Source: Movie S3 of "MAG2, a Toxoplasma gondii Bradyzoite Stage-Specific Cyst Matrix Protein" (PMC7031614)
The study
Toxoplasma grows inside a vacuole in its host cell, either as fast-dividing tachyzoites or as slow-growing bradyzoites, whose vacuole becomes a cyst. The authors tag matrix proteins with a red fluorescent protein and use fluorescence recovery after photobleaching (FRAP) to study how they move within these vacuoles.

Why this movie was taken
It is a representative FRAP experiment on the tachyzoite stage (pH 7). Parasites of the Pru strain carry the matrix antigen MAG1 tagged at its own locus with mScarlet (red); they grow in human foreskin fibroblasts and were imaged live the day after infection, at 37°C. Single panel, red channel only; the GFP used as a control in bradyzoites is not expressed at this stage. The purple circle marks the area to be bleached. The protocol was three images before bleaching, 10 bleaching steps at full laser power, then one image every 2 s for about 1 min. The printed clock is in seconds (0 to 56 s); exactly when the bleach falls on it is not stated. No scale bar.

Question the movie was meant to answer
After bleaching, does MAG1-mScarlet signal return to the bleached area, and if so how much and how quickly?

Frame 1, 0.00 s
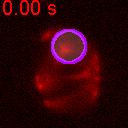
A parasitophorous vacuole holds tachyzoites inside a host fibroblast, separated from the host cytoplasm by its own membrane. MAG1 is known from other work to be a dense granule protein that the parasites secrete into the matrix around them; at this stage most of it stays there, with only occasional puncta reaching the host cytosol (PMC8262993). MAG1-mScarlet therefore reports where this protein sits, either in the vacuolar lumen or still inside secretory compartments; the parasite bodies carry no label of their own.

The tagged protein is unevenly distributed here: it collects in patches along the vacuole's edge and in a band crossing its interior, around darker, elongated regions that are probably parasite bodies excluding it. The surrounding fibroblast shows little signal above background, consistent with most MAG1 staying in the vacuole. Parasite number and outlines cannot be read reliably from this channel.

The marked area still contains a MAG1-rich patch, so the vacuole appears to be in its pre-bleach state. Bleaching will destroy fluorescence there without removing the protein. Any return within a minute should mainly reflect unbleached MAG1 moving in from connected parts of the vacuole, since new synthesis and mScarlet maturation are much slower. Lasting darkness would mean MAG1 is bound in place, or enclosed in a compartment with no unbleached supply.

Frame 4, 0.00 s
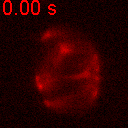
The vacuole is seen here at the same instant as before, still at clock zero and without the marker, so the unchanged MAG1 pattern says nothing about its stability over time. The target patch is bright and bleaching has not yet happened. With the marker gone, the target's surroundings can be read, and they matter for what follows.

The MAG1-rich patch lies inside the vacuole rather than against its edge, at one end of a dark oval that is probably a tachyzoite excluding the protein. Fainter MAG1 signal continues from the patch along the side of that oval toward the rest of the vacuole, and a weak haze surrounds it. This suggests, without proving, that the patch is a wider pocket of a continuous lumen squeezed between parasites. If so, unbleached MAG1 could reach it through these narrow spaces. A cluster of secretory granules inside a parasite, with no such supply, could look similar at this resolution.

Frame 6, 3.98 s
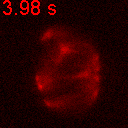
The vacuole holds a steady MAG1 distribution over these four seconds. The target patch is still about as bright as before, and the edge patches and the band between the dark, probably parasite-filled regions keep their places. Small changes in their outlines are no larger than the flicker between images. No bleach is evident, and images at 0, 2 and 4 s fit the three planned before it.

The steady pattern shows that neither the parasites nor the pockets around them shift noticeably on this timescale, so a sudden loss in the target should not be mistaken for movement. It does not show that MAG1 is immobile: freely diffusing molecules could exchange between pockets while the overall distribution stays constant. The bleach is needed to tell these apart.

The fainter MAG1 extension along the neighbouring dark oval persists, so it is probably real structure rather than noise, though a connected lumen remains unproven. Ordinary imaging causes little obvious fading.

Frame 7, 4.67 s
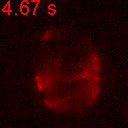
The bleach has now destroyed the mScarlet fluorescence in the target pocket. MAG1 is presumably still there but invisible: the pocket has fallen to about 11% of its starting signal, while the far half of the vacuole keeps about 95%. Loss this abrupt and local fits photobleaching, not secretion, degradation or parasite movement.

The loss reaches well beyond the target. The surrounding haze has nearly vanished, the MAG1 strip along the neighbouring dark oval keeps only about half its signal, and the nearest edge patch has lost about 40%. Stray laser light is enough to explain this: in this study's movie of a bradyzoite cyst, where MAG1 hardly moves, the loss falls off with distance from the target in much the same way. The spread of the bleach is therefore no evidence that MAG1 is mobile.

In all, about a quarter of the vacuole's fluorescence in this plane is gone. This matters for what can follow, because a fully mobile pool shared across the vacuole could bring the pocket back to only about three quarters of its starting level. No recovery is visible yet.

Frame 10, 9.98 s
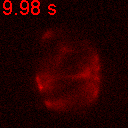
Unbleached MAG1 is now moving back into the target pocket, and quickly. The pocket rises from about 11% of its starting signal just after the bleach to 22% at 6 s and about 40% by 8 to 10 s, as a faint but distinct patch in its original place. The MAG1 strip along the neighbouring dark oval is visible before the pocket, but mainly because half of its signal survived the bleach, so this order does not show that MAG1 flows in along it. The haze around the pocket returns at the same time from several sides, as expected if MAG1 spreads in from the surrounding lumen.

Recovery within seconds is too fast for new synthesis and mScarlet maturation. Spontaneous return of mScarlet from a reversible dark state can account for only a small part: in this study's bradyzoite cyst movie, MAG1-mScarlet bleached in the same way regains only about 5% of its starting signal over the same time. A mobile pool in a connected lumen is therefore more likely than a sealed cluster of granules.

The nearest edge patch shows no recovery, so it may exchange more slowly. The distant regions lose only about 1% of their starting signal.

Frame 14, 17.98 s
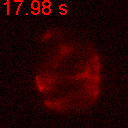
Unbleached MAG1 keeps refilling the target pocket, but more slowly than in the first seconds. The pocket goes from about 40% to about 50% of its starting signal by 18 s and becomes broader and more distinct, though the gain between neighbouring images is barely above flicker. The MAG1 strip beside the dark oval stays at roughly half its starting signal without gaining, so it remains a possible route but its signal does not demonstrate supply along it.

MAG1 moves more slowly here than a freely soluble protein would. In this study's movie of untargeted mScarlet secreted into a bradyzoite cyst, the return is complete within about a second of the bleach. MAG1 may be slowed by narrow gaps between parasites, or by transient binding to membranes or other secreted proteins; the rate alone cannot say which, and the two vacuoles differ in stage and shape.

The nearest edge patch stays dim, so its MAG1 is probably poorly connected or more tightly held. The distant patches lose a further 5% or so, which imaging fade alone could cause. The parasite-excluded regions keep their places, so parasite movement does not explain the return.

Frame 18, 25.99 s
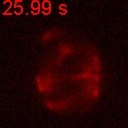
MAG1 continues to accumulate in the target pocket, but the gain is now small. Over these eight seconds the pocket rises from just over 50% to just under 60% of its starting signal and becomes more sharply set off from its surroundings. Half of the return seen so far had already happened within about four seconds of the bleach, so recovery is slowing as the difference between bleached and unbleached MAG1 evens out.

The pocket is now clearly brighter than the strip beside the dark oval, and it has also overtaken the nearest edge patch, which it had only matched at about 10 s. Free diffusion evens out concentration, so the pocket must either be a deeper volume of lumen than the thin strip or contain sites that transiently hold MAG1.

The distant edge patches and lower strand look a little dimmer, which could reflect imaging fade, MAG1 redistribution or a focus shift. The nearest edge patch shows no sustained gain, in keeping with slower exchange there.

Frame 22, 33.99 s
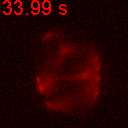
MAG1 in the target pocket has nearly levelled off: over these eight seconds the pocket shows no gain larger than the flicker between images and holds just under 60% of its pre-bleach signal. The exchange that refilled it over the preceding twenty seconds therefore now brings little net gain.

The shortfall need not mean that the missing MAG1 is immobile. The vacuole is a closed, small reservoir, and the bleach destroyed about a quarter of its fluorescence in this plane, so bleached molecules mixing through it would lower the level that even a fully mobile pool could reach. A bound fraction and fading from imaging could also contribute. The nearest edge patch still does not recover, which keeps slow local exchange plausible there.

The interior band and the dark, probably parasite-filled regions keep their places, and the distant patches show no clear further loss.

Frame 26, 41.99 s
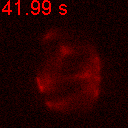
The MAG1 in the target pocket is still creeping upward. The pocket keeps its place and shape and goes from just under to just over 60% of its pre-bleach signal over these eight seconds, a gain only slightly larger than flicker. The unbleached far half of the vacuole loses about 4% over the same interval, so set against the rest of the vacuole the pocket's gain is larger than it looks, and unbleached MAG1 is probably still arriving. Most of the visible recovery nevertheless came in the first 20 s after the bleach; what continues is a slower phase.

The pocket stays clearly brighter than the strip beside the dark oval although net refilling is now slow. The contrast is therefore probably close to a steady-state feature, either a deeper volume of lumen or sites where MAG1 binds and releases. This movie cannot separate them.

The nearest edge patch still shows no recovery, and the pocket is now well above it, reversed from the first images after the bleach. MAG1 exchange thus seems to differ between regions of one vacuole, unless focus drift hides a small gain there.

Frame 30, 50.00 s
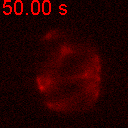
The target pocket keeps its brightness within flicker over these eight seconds, at a little over 60% of its pre-bleach signal, and the strip beside the dark oval varies slightly between images without a trend.

This level is probably not a true standstill of MAG1. The unbleached far half of the vacuole goes on dimming, by about 2% here and about 6% since 34 s, at a pace like that of imaging fade in this study's bradyzoite cyst movie, where MAG1 hardly moves. A pocket that holds or gains while its surroundings fade is most simply explained by slow, continued arrival of unbleached MAG1, although focus drift could contribute. The slow phase could be MAG1 exchanging with binding sites, or spreading through narrow gaps from farther parts of the vacuole. Bleaching the pocket again, or imaging at lower laser power, could help separate these.

The nearest edge patch shows no recovery and keeps dimming slightly, consistent with slower local exchange.

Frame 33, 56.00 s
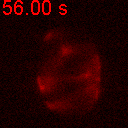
The target pocket ends the recording at about 64% of its pre-bleach signal, with changes in these last images no larger than flicker, and the strip beside the dark oval remains in place at roughly half its starting signal. The rest of the vacuole has dimmed slowly through imaging, so the pocket's true recovery is larger than it looks: about 80% when set against the unbleached far half.

For this tachyzoite vacuole, then, MAG1 signal does return: visibly within seconds of the bleach, half of it within about 3 to 5 s, and most of it within 20 s, followed by a slow gain. Relative to the fluorescence left in the whole vacuole, the pocket has regained about 90% of its starting share and the whole bleached area nearly 80%. Much of the shortfall is therefore loss of fluorescent molecules from a small vacuole, and most MAG1 in the pocket is mobile, probably moving through connected lumen between parasites.

Recovery is uneven, however. The part of the bleached area facing the vacuole's interior regains about 70% of its signal and the part facing the near edge only about 40%. The nearest edge patch has not brightened at all, in keeping with poor connection or tighter retention there, though neither is shown directly.

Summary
Toxoplasma tachyzoites live in a vacuole inside the host fibroblast and, from other work, secrete MAG1 mostly into the matrix around them (PMC8262993). Here MAG1-mScarlet collects in edge patches, an interior band and an inner pocket, around dark ovals that are probably parasites. This pattern is steady from 0 to 4 s. By 4.67 s bleaching has cut the pocket to about 11% of its signal, halved the strip beside one oval and dimmed the nearest edge patch by about 40%, while the far half keeps about 95%. The loss beyond the target fits stray laser light, since a bradyzoite cyst with nearly immobile MAG1 shows the same spread. The pocket regains about 40% of its starting signal by 8 to 10 s, 50% by 18 s and nearly 60% by 26 s, then creeps to about 64% by 56 s while the unbleached regions slowly fade. Parasite-excluded regions barely shift, and recovery is too fast for new synthesis. Reversible darkening of mScarlet can explain little of it, because the same tag in that cyst hardly returns. The return therefore most likely reflects unbleached MAG1 moving through a connected lumen between parasites, which is inferred rather than seen directly.

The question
Yes, MAG1 signal returns, quickly and substantially. In the pocket half of the return comes within about 3 to 5 s of the bleach and most within 20 s, with a slow gain afterwards. The final level is about 64% of the starting signal in the pocket and 53% over the whole bleached area, or about 80% and 67% after allowing for imaging fade. The bleach also destroyed about a quarter of the vacuole's fluorescence in this plane. Relative to what was left, the pocket recovers to about 90% and the bleached area to nearly 80%, so most MAG1 there is mobile. In this study's bradyzoite MAG1 movie the bleached area ends at only about 22%, uncorrected, so MAG1 moves far more freely in this tachyzoite vacuole. These are estimates from a compressed movie, one plane and one vacuole, and cannot give the typical value for either stage.

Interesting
First, the pocket refills in its original place and stays brighter than the strip beside it. It may be a deeper volume of lumen, or MAG1 may bind and release there. I am confident of the pattern, not the cause. MAG1 also returns over several seconds, whereas untargeted mScarlet in a bradyzoite cyst levels off within about a second, which would fit binding or narrow gaps. Imaging in three dimensions beside an inert secreted fluorescent protein in tachyzoite vacuoles would separate these.

Second, recovery is uneven. The interior-facing side of the bleached area regains about 70% of its signal, the side toward the near edge only about 40%, and the nearest edge patch none by 56 s. MAG1 exchange may thus differ within one vacuole. Confidence is moderate, because focus drift could hide a small gain. Bleaching that patch alone, with a membrane marker and longer imaging, would test it.

Third, the pocket keeps its level, or gains slightly, while the rest of the vacuole fades, so an apparent plateau probably hides a slow second phase of exchange. Confidence is moderate, because small focus changes could mimic it. Imaging at lower laser power for several minutes would show whether it continues.

